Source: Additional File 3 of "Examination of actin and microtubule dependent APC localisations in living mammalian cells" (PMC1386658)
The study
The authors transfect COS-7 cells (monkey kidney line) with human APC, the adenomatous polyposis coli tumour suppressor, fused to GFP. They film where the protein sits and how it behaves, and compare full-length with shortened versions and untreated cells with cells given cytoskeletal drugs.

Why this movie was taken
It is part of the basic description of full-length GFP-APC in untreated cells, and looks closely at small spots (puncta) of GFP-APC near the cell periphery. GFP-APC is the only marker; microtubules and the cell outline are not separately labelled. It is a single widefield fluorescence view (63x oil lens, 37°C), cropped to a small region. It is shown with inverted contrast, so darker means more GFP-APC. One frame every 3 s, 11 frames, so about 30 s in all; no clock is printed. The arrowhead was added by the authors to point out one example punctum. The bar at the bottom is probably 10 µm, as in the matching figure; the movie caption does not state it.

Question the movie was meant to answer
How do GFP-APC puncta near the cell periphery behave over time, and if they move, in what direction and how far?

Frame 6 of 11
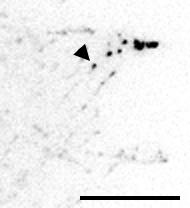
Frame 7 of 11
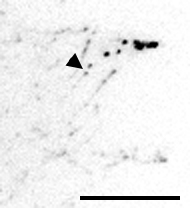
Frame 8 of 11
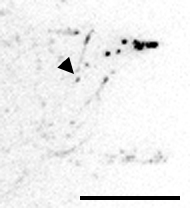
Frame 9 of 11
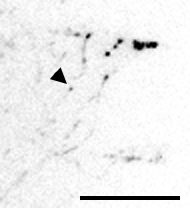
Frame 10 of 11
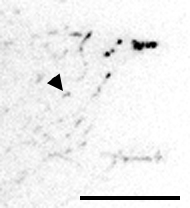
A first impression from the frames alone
APC left behind at the split may turn around and be handed to a neighbouring, outward-directed filament. Seen: after the single punctum of frame 6 becomes two in frame 7, the trailing spot does not simply stay put. Spots can be joined into a smooth arc: small sideways steps in frames 7 and 8, about 0.5 µm outward and sideways in frame 9, then about 1.2 µm outward in frame 10. By frame 11 the discrete spot is gone behind the dark head of the neighbouring track. The lower part of that track swings toward the trailing spot between frames 8 and 9, and in frame 9 the spot lies on it. Inference: the split may happen near a filament crossing, where one assembly is shared between a retreating and an outward-going track. This would be cargo exchange rather than simple deposition. Identity is unproven at 3 s sampling.

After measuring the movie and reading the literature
Dropped APC spot may board a neighbouring filament
In one event, a clump of APC protein retreating from the cell edge splits in two, and the half left behind seems to meet a neighbouring filament and move outward along it, although with so few pictures we cannot prove it is the same clump.

First, the limits: this is one event, and the two tests that would decide it, faster imaging and labelled tubulin, cannot be run on these data.

When a microtubule pulls back from the cell edge, APC at its end can break in two. Here one retreating spot in frame 6 becomes two in frame 7, with combined brightness roughly preserved (3055 before, 3259 after). The authors already describe such partial deposition and say it occurs in this movie. The question is what happens to the part left behind.

Seen: fitted spots can be joined in steps of 0.33, 0.50 and 1.19 µm from frame 7 to 10, with a possible shoulder further on in frame 11. Between frames 8 and 9 the drop site falls from 93 to 23, near background, while a spot of similar peak brightness appears half a micrometre away. In that interval a neighbouring filament swings 0.3-0.6 µm sideways and then runs through the spot. The spot's distance to the nearly stationary tip then falls from 3.0 to 2.1 to 1.5 µm.

Untested: that these spots are one object, that the filament is a microtubule, and what drives the motion. An unrelated bead passing as the dropped spot is lost is as likely as handover, about 40% each. A faint frame 8 blob on the filament has a steadier speed than the handover path, but only a third of the flux (544 against 1631). Also against handover: flux rises 30% in frame 9, that spot is elongated, a faint spot is back at the drop site in frame 10, and random places have a 13% chance of a bright spot this close, probably more along the filament.

Repetition is weak. Of two splits examined, the left-behind spot may move in one and stays put in the other, File 4. File 2 has a whole punctum that retreats, pauses and leaves on a differently oriented filament, a turn of about 90 degrees. That is not a split, may involve merging beads, and may come from the same cell. The automatic search missed the known event and is uninformative.

Figure 4K-L prints this moment but marks only the retreating half. Its labels imply 7.5 s per frame against 3 s in the caption; the measured retreat fits 3 s better. The nearest paper opened is the source itself; cargo switching between filaments is known for other cargo. What may be new is the second journey of a shed APC fragment, in one event, with key older papers closed to me.

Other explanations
1. The dropped spot is lost while an unrelated bead already on the neighbouring filament passes: about 40%. For: a faint blob at (77,70) in frame 8 on that filament would move 1.2 µm to the frame 9 spot and 1.2 µm to the frame 10 spot, a steadier speed than the handover path. Against: blob flux 544 against 1631, amplitude 45 against about 101, so it would have to brighten about threefold just as the dropped spot vanished; its measurement is uncertain, next to the drawn arrowhead.
2. Partial handover, or the dropped spot fading in place: about 15%. For: faint spot at the drop site in frame 10 (flux 522). Against: site nearly empty in frame 9 (23), so steady fading at a fixed place does not fit; the bent filament crosses the site in frame 10.
3. The same microtubule regrowing after shrinkage, as described for File 5: about 5%. Against: the outward path lies at a large angle to the incoming one.
4. Drift, repeated frames or display artefact: very unlikely.

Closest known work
Nearest opened: PMC1386658 (source). Same: split, deposition, tipward movement, regrowth. Left as new: the possible fate of the deposited part on a second filament, n = 1.
PMC11617872 (opened): APC tracks growing and shrinking ends in LLC-PK1 cells and cites kinesin-2 transport to the edge; no filament exchange in the passages read.
PMC3573032 (opened): simulates motor cargo switching at filament intersections and summarises melanosome switching on actin; same general kind, different cargo and filament.
PMC9859758 (opened): Kar9, a yeast functional APC homologue, forms tip bodies that split and fuse; no transfer seen in the passages read.
PMC4895226 (opened): kinesin-1 and kinesin-2 in APC localisation; no switching in the passages read.
Not openable: PMC1446093 (a reference seen); PMC2174811, an id recalled from memory for a Xenopus GFP-APC paper; PMC9907159, an id guessed for Baumann 2022 (the paper is known here only as a reference in a check, and a check did not return it). Prior reports there cannot be excluded.

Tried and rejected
Automatic search for spots that stay, vanish, then reappear 3-7 px away and move on: 1 hit in the main movie (in the bright puncta row, not this event), 18 in File 2, 44 in File 5, 430 in File 1, 0 in File 4. It missed the event under study: the frame 7 and 8 maxima, (90,65) and (86,64) in a check, are 4.1 px apart, above its 3.6 px limit. A test that misses the known case cannot count for or against repetition. A nearby match after vanishing occurred in 8 of 18 (main) and 43 of 106 (File 2) cases, against 28 of 107 and 96 of 574 at a shifted time, but ordinary movement can explain that excess.
Forced two-spot fit of frame 9 with a residue near the drop site gave amplitude 25 but hit its position bounds; it argues only weakly against a full-strength spot left in place.
Drift and repeated frames rejected.

